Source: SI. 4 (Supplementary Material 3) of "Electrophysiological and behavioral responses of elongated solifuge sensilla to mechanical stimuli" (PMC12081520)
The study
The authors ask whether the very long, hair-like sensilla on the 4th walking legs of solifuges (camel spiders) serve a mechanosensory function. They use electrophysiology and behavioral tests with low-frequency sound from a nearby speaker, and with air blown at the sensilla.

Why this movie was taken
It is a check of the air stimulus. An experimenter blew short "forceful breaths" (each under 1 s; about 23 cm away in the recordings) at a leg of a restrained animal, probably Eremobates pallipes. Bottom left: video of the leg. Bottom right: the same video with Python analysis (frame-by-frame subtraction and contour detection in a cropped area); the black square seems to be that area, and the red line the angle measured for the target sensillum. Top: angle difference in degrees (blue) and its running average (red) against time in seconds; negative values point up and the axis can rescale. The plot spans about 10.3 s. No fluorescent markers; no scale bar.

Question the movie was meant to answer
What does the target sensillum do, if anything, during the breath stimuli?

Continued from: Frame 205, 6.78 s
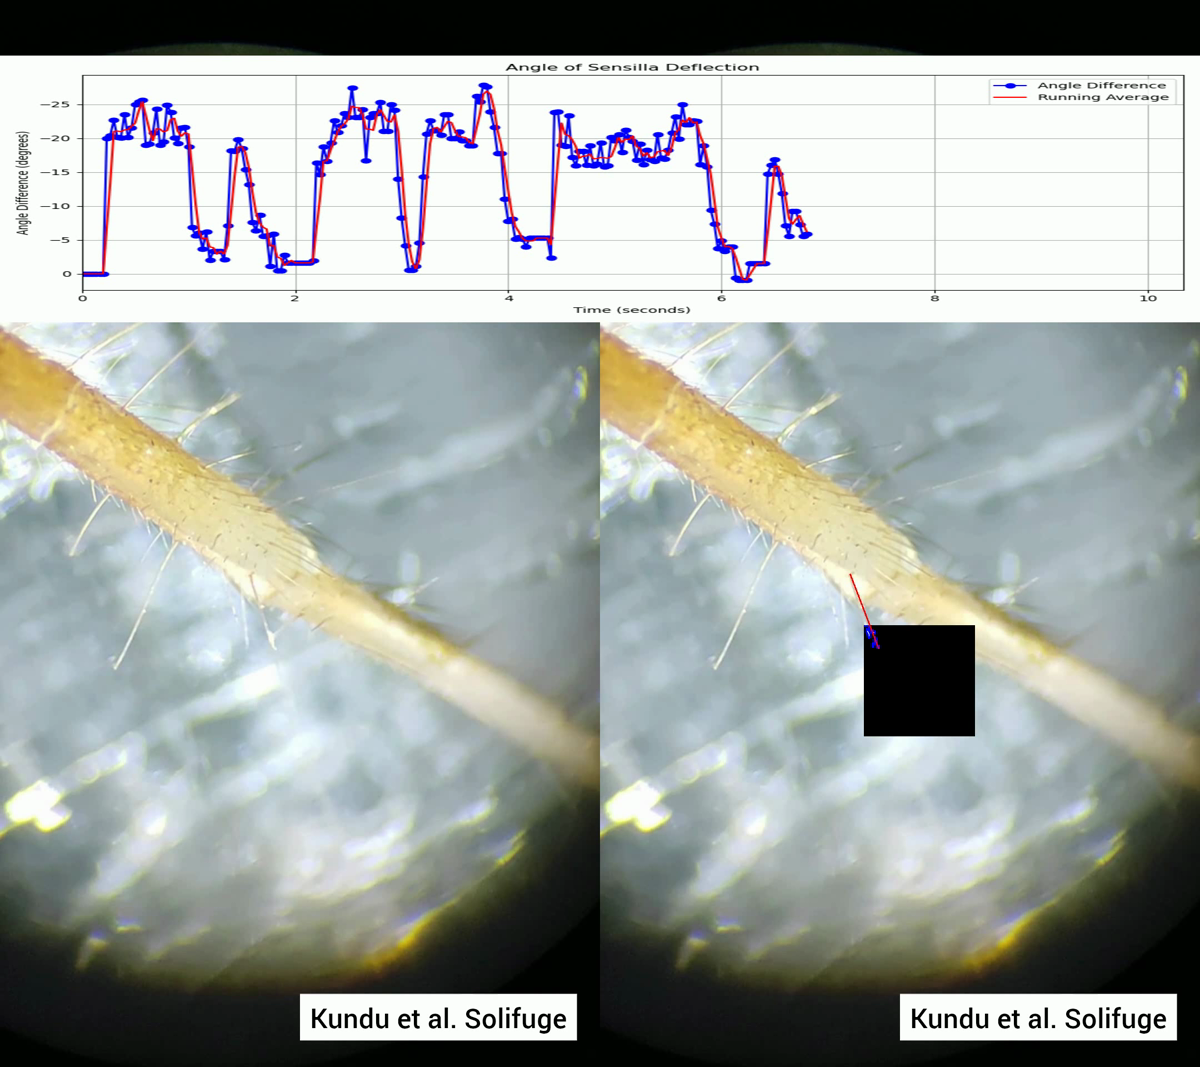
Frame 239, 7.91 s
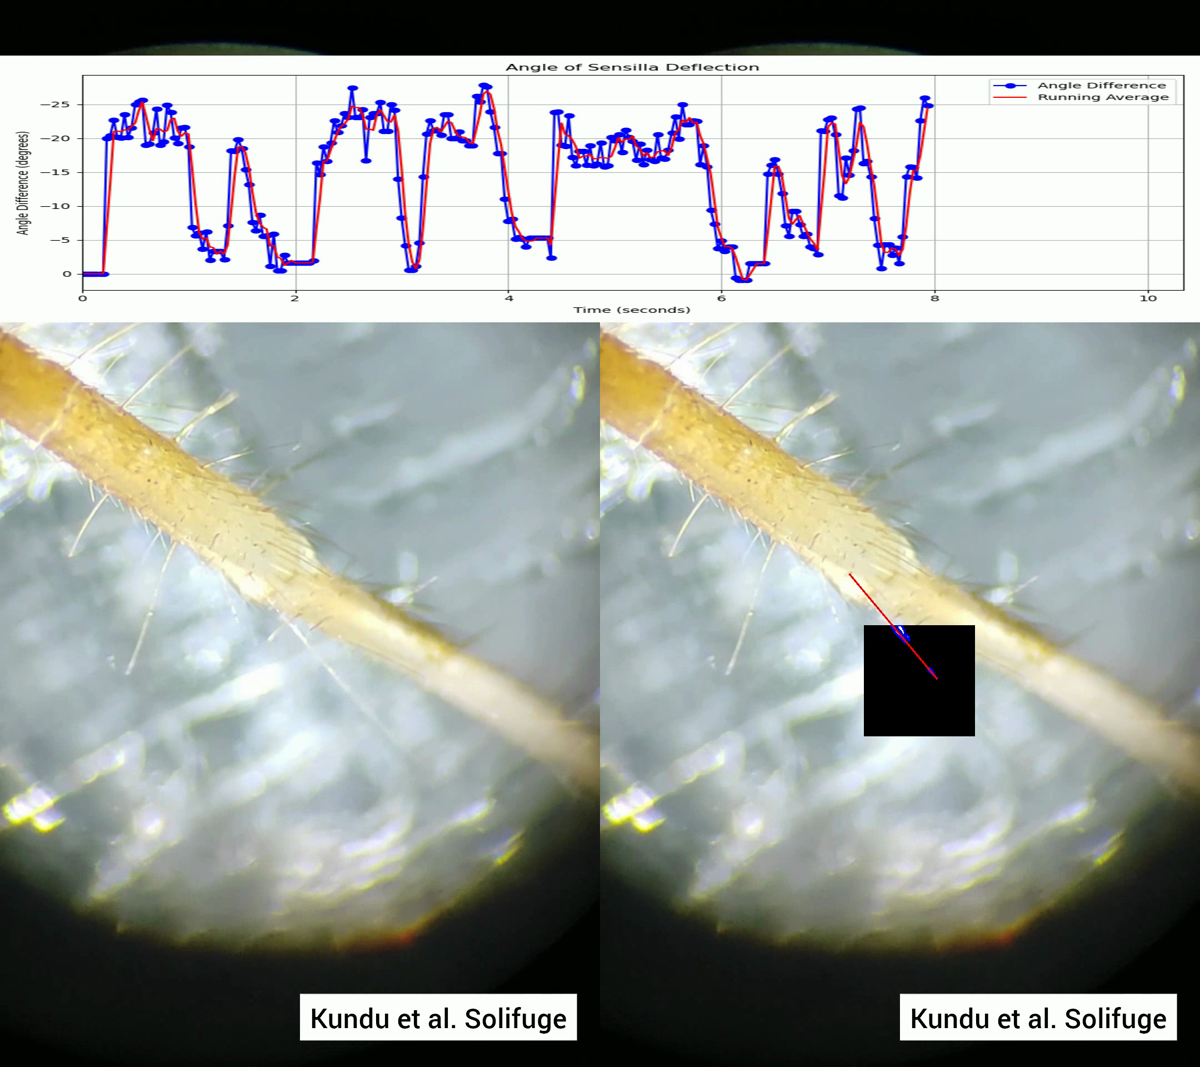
The target sensillum follows unsteady airflow through a seventh and an eighth deflection, with full recoil between them, so its socket still yields and returns quickly after repeated bending. The trace jumps from about −3° past −21° near 6.9 s, falls to about −11.5°, then peaks again near −24.5° at 7.3 s. Both the partial release and the second peak are real: the long shaft visibly steepens by about 10° and then swings back even closer to the leg than before. Two puffs probably overlapped before the hair could reach rest.

By about 7.4 s the fine hair above the joint is visible again while the target still slants faintly beneath it, so both hairs straighten together as the air drops. The target then reaches its hanging rest position.

The eighth deflection builds in steps, pausing near −15° before reaching about −25°. The shaft appears first at an intermediate slant, then closer to the leg, so its tilt tracks growing drag rather than snapping between two positions. The thicker sensillum upstream leans toward the tip too, most when the target does, while the leg stays put. The final plotted value comes from scant contour, but the shaft's own slant, 25° or more from rest, supports a deflection of that size.

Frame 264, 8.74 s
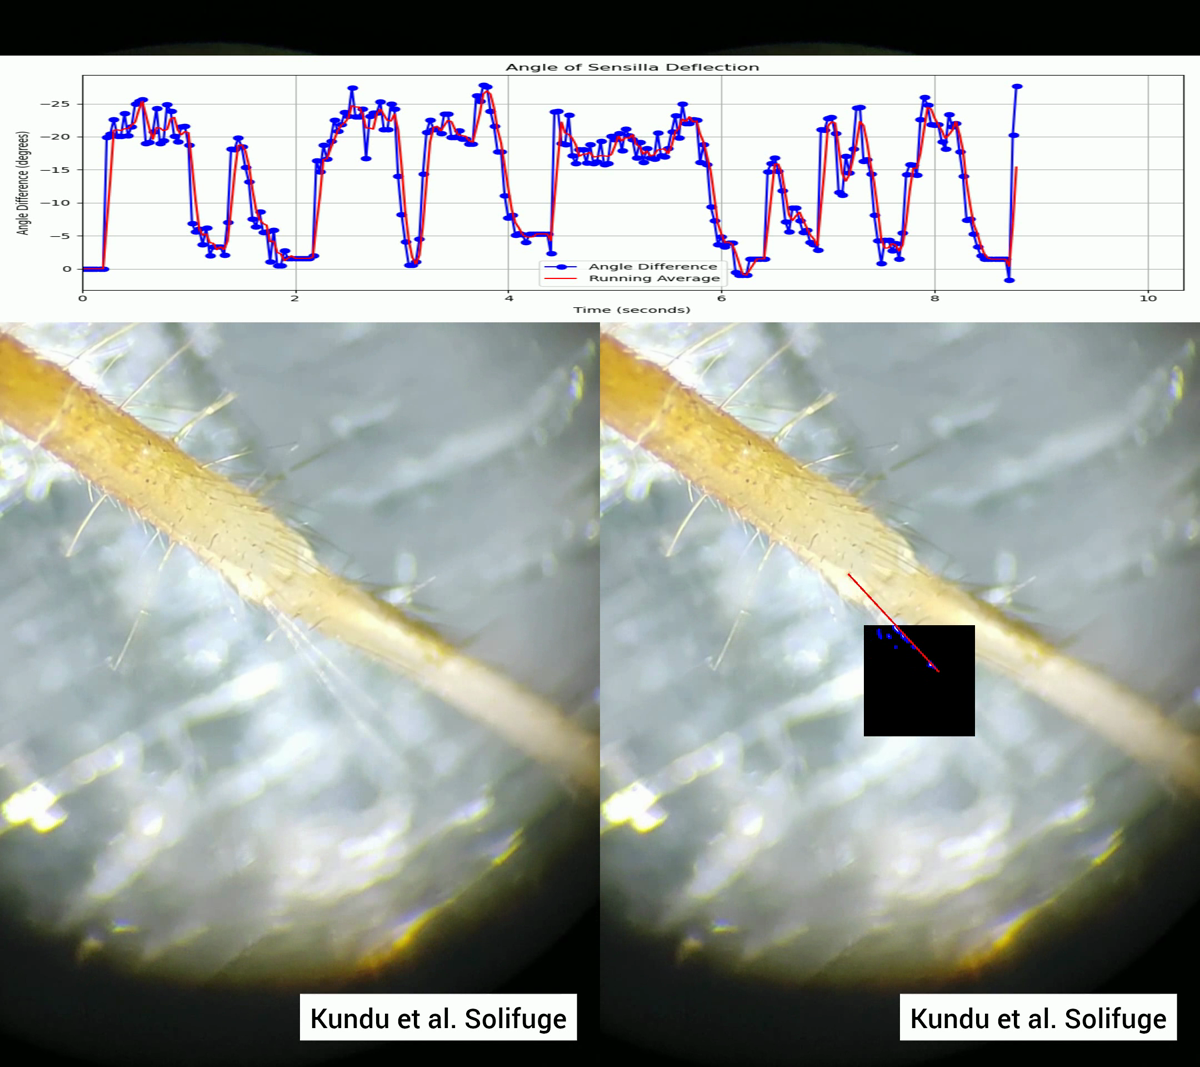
The target sensillum holds its eighth deflection, recoils to rest, then is caught by a ninth airflow, so its socket still returns and yields readily. The tilt varies between about −19° and −23.5°, then falls to −7.5° by 8.3 s and about −1.5° by 8.5 s. The thicker sensillum upstream swings back slightly ahead of it while the leg holds still, fitting a shared loss of drag to which the target stays sensitive for longer.

The recoil shows that the target is the hair hanging beneath the joint: as the long shaft steepens it forms one continuous line with the hanging base, and the fine hair above the joint is visible at the same time.

Near 8.7 s the target springs out again within one or two video frames. The thicker hair blurs and leans about 5° as the target does, then is nearly back one frame later, so the air reaches it at once but hardly holds it over. The target shaft looks doubled, which suggests movement during the exposure. Its outer outline lies about 28° from rest, so the −27.5° value, though fitted to scattered scraps, probably reflects a brief swing about as large as the biggest earlier ones.

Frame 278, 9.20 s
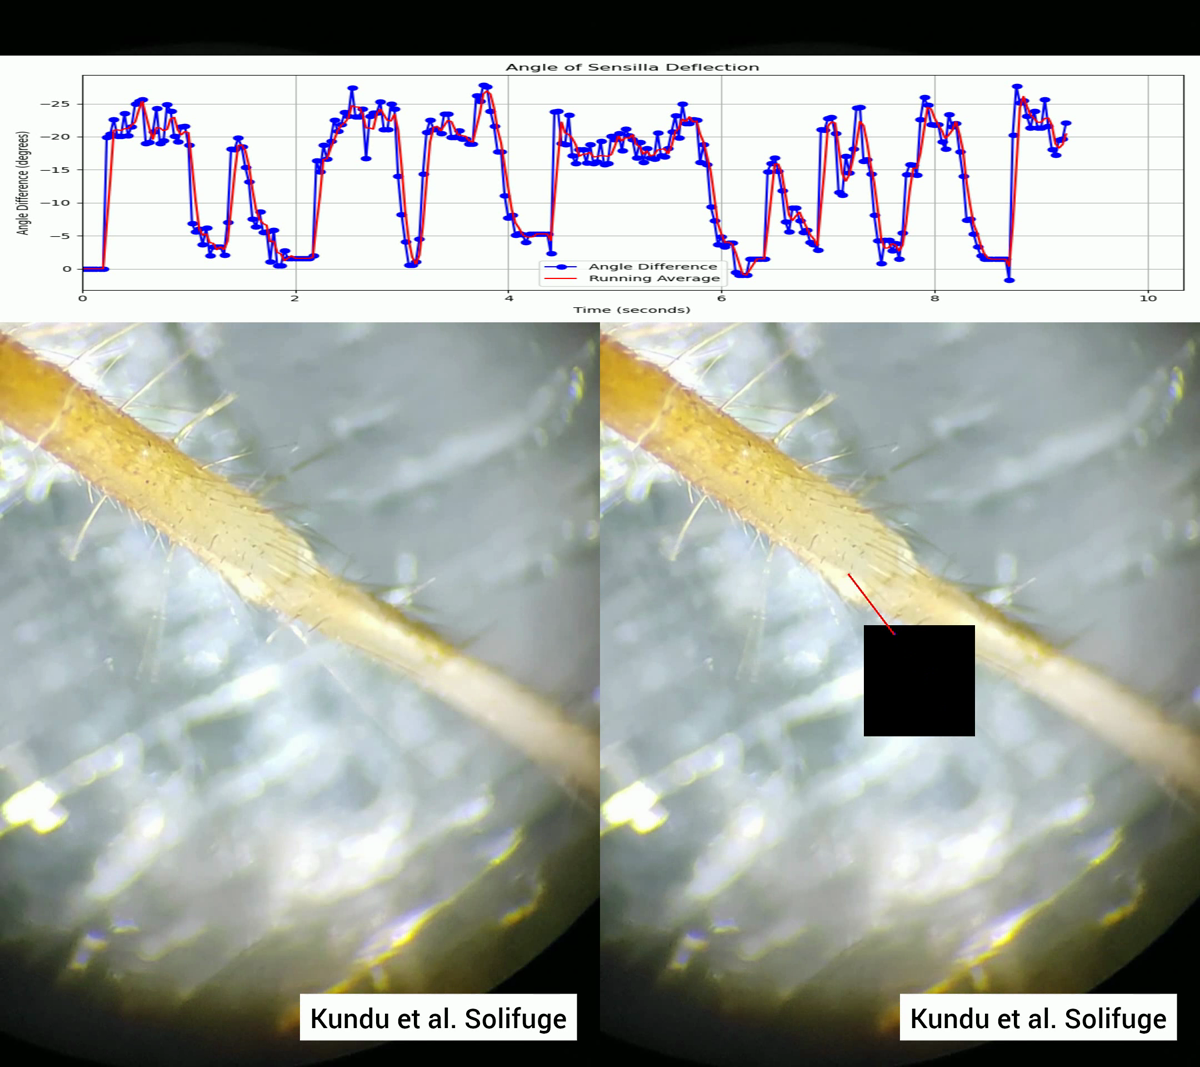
The ninth airflow keeps the target sensillum bent toward the leg tip for about 0.45 s, with no recoil yet, so drag is still balancing the socket's restoring torque. The thicker sensillum upstream, which had only flicked over when the target sprang out, now leans by a fluctuating 4° to 12° while the leg stays put. Its lean comes and goes over tenths of a second as the target holds, which suggests a stiffer hair following variations in a strong, unsteady flow.

The trace mostly stays between −21° and −25.5°, dips to about −17.5° near 9.1 s, then rises to −22°. The dip is well supported: the long shaft is sharply outlined then, and the fitted line follows it at a steeper slant. Airflow therefore probably weakened briefly. The last rise comes from a nearly empty analysis area, but it is probably real too, because the faint shaft lies closer to the leg again and the thicker hair leans further at the same moment. Drag on both hairs thus fell and rose together.

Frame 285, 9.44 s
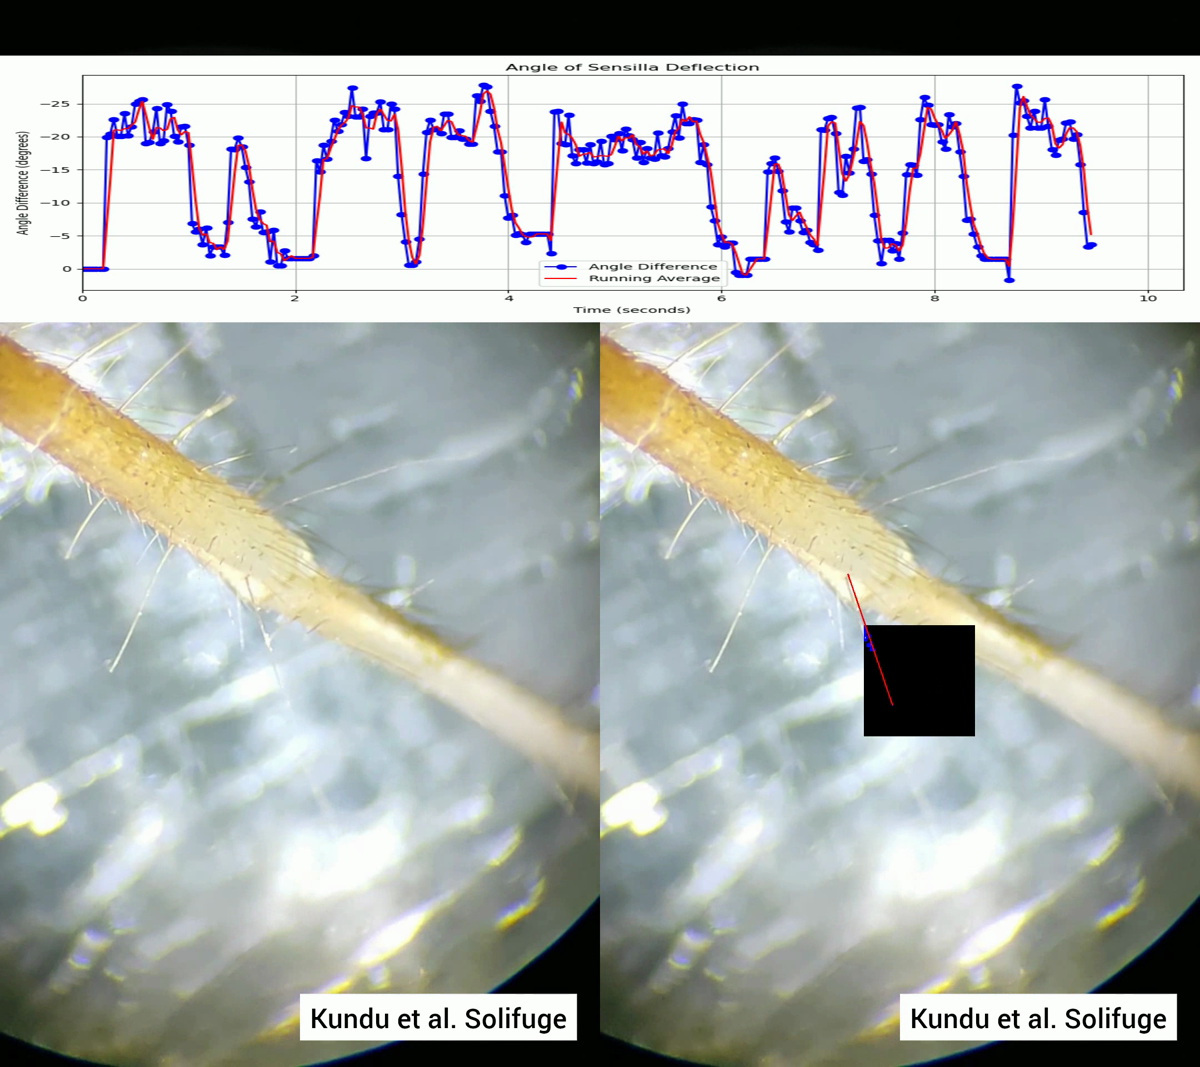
The target sensillum recoils as the ninth airflow fades, with elastic torque in its socket returning the shaft most of the way in about 0.1 s. The leg shifts only slightly, by about 2% of its width, far too little to carry the hair through this angle. Recoil starts before the trace shows it: near 9.3 s the shaft is steeper and looks doubled, but the fitted line still follows its older outline at about −20°. The trace then drops to about −8.5° and −3.5°. These last values come from edge scraps over the target's base, so they measure the remaining tilt only roughly; the shaft itself still lies several degrees from rest and creeps back more slowly.

The thicker sensillum upstream has already swung back most of the way while the target is only partly released. It probably needs more drag to stay tilted, so a stiffer mounting or weaker local air fits this best.

The hanging hair reappears with a faint line continuing beyond its tip, in the frames where the fine shaft above the joint is also visible. The hanging hair is thus the target's base, and the fine shaft is a second hair on the opposite side that straightens with it.

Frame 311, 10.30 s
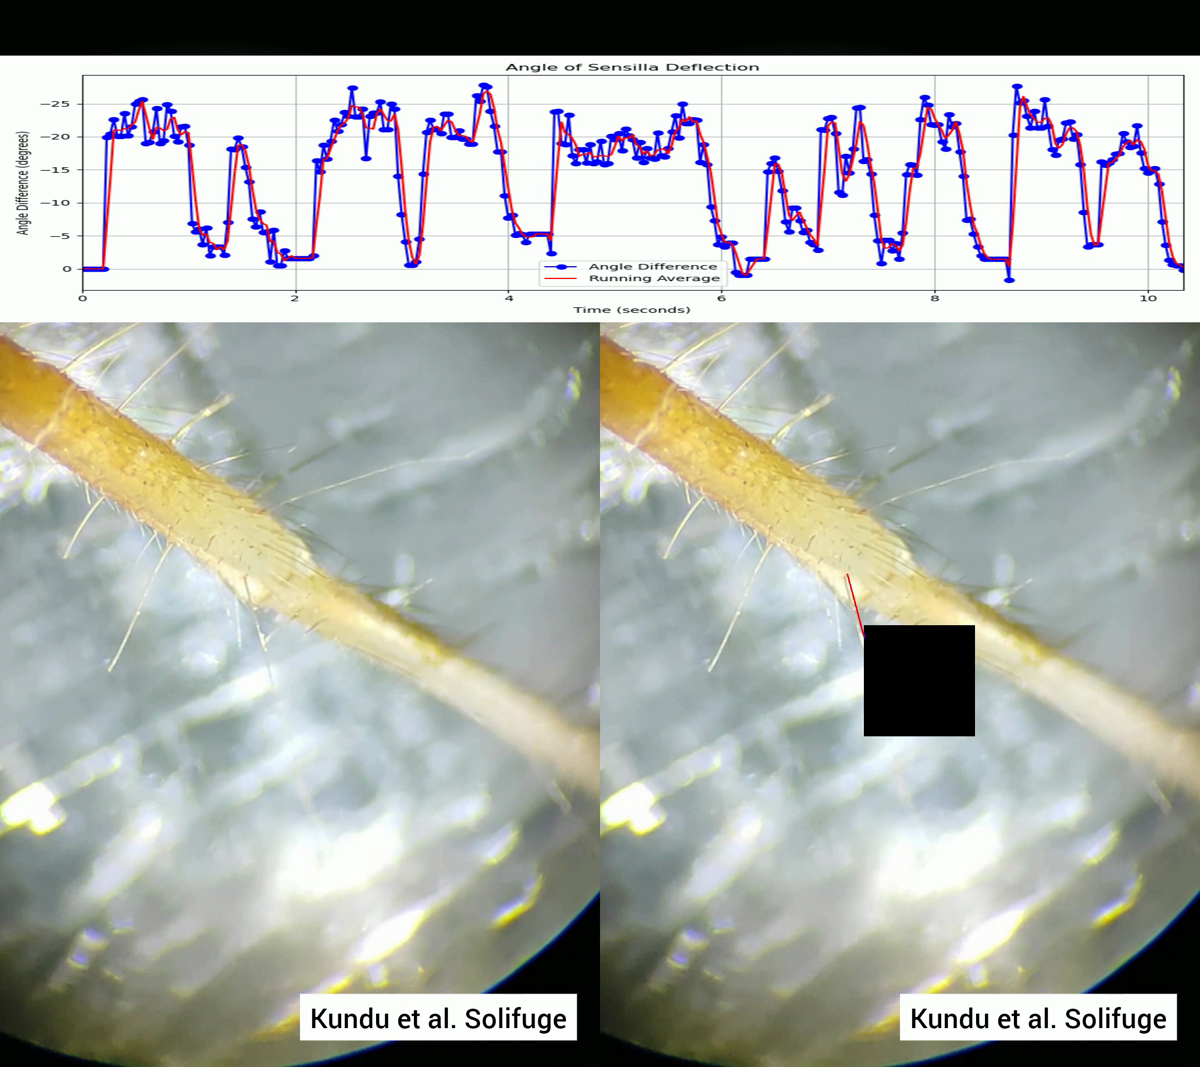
The target sensillum goes through a tenth deflection and recoil, so its socket still yields and returns the shaft after about 10 s of repeated airflow. The trace jumps from about −3.5° to −16° in roughly one video frame near 9.55 s, then climbs to −21.5° by 9.9 s, probably as drag builds. The long shaft visibly leans further toward the leg tip, but the exact peak rests on sparse contours.

The release is better supported: near 10.0 s the shaft is sharp, steeper and well outlined at about −15°. It then reaches the last 10° in about 0.1 s and covers these more slowly, with the fine second hair reappearing partly bent toward the leg tip and straightening alongside it. By 10.3 s the trace reaches 0° and the hanging hair is back near its starting posture. The final zero comes from an empty analysis area, so the hair's posture is the stronger evidence of recovery.

The thicker sensillum upstream leans about 8–10°, roughly half as far as the target, and is almost back while the target is still well bent. The leg stays put throughout. The probable breaths therefore move this hair by passive drag, typically by 20° to 25°. That supports the first step of air-flow sensing, but whether its neurons fire needs the electrophysiology.

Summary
The target sensillum, the long hair hanging beneath the joint, behaves as a passive, spring-loaded lever. Its cuticular shaft catches moving air, tilts in a flexible socket while the leg barely moves, and returns when drag falls. In arachnid mechanosensory hairs generally, such tilt deforms dendrites at the base and drives spikes; neither is visible here.

About ten deflections occur. The hair first swings toward the leg tip at about 0.2 s and recoils near 1.0 s. A brief, smaller response follows at 1.4–1.8 s, then stronger ones at 2.2–3.0 s and 3.2–4.0 s. The fifth lasts from 4.4 to about 5.9 s, longer than the stated breaths, so gusts probably overlapped. A weak sixth response comes at 6.4–6.8 s, a double-peaked seventh at 6.9–7.5 s, and others at 7.7–8.3, 8.7–9.4 and 9.55–10.2 s. Strong responses mostly reach 20–25°. By 10.3 s the hair is back near its starting posture, without obvious loss of elastic return.

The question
During the probable breaths, the target sensillum tilts toward the leg tip, stays deflected while air apparently continues, and recoils afterward. The movie answers this clearly for movement, and fairly well for its size. The faint shaft hangs about 15° from the vertical of the image at rest and lies near 35–40° when deflected, a swing of 20–25° that agrees with the trace. Brief larger swings of about 28° near 3.75, 7.3, 7.9 and 8.7 s are also seen in the shaft itself. The isolated −27° point near 2.5 s and the flat values from empty analysis areas are unreliable.

The leg stays within a few percent of its width during each response, so it does not carry the hair. No separate breath marker or still-air control is shown, so breath timing is inferred. Sensory firing is not tested here.

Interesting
1. The thicker sensillum upstream leans less, usually by 5–10°. In nearly every release it is most of the way back while the target is still about half deflected, although it starts to lean within a frame or two of the target at several onsets. The two hairs may cover different airflow ranges. I am fairly confident of the difference, but less so of its cause, since local airflow could differ. Calibrated flow and measured socket stiffness would test this.

2. The fine shaft above the joint is a second compliant hair, rooted on the opposite side of the leg. It is seen together with the slanting target near 1.6, 7.4 and 10.1 s, and its outer part is then bent toward the leg tip. It vanishes with every onset, once or twice a frame before the target's main swing, and stays displaced in the lull near 6.7 s when the target is almost at rest. It may therefore be the more sensitive of the two, and hairs on opposite sides could together report airflow direction. Confidence is moderate for sensitivity and low for direction, because blur hides its full swing. Two-camera, high-speed imaging with graded air from several directions would help.

3. The hair usually reaches its plateau within a few video frames and holds it. It returns most of the way in about 0.1 s, then covers the last several degrees more slowly, without obvious ringing. This suggests strong damping, or air that fades gradually, and a possible sustained signal, but video speed could hide oscillation. High-speed imaging with simultaneous recording during air steps would separate sustained from onset-only firing.

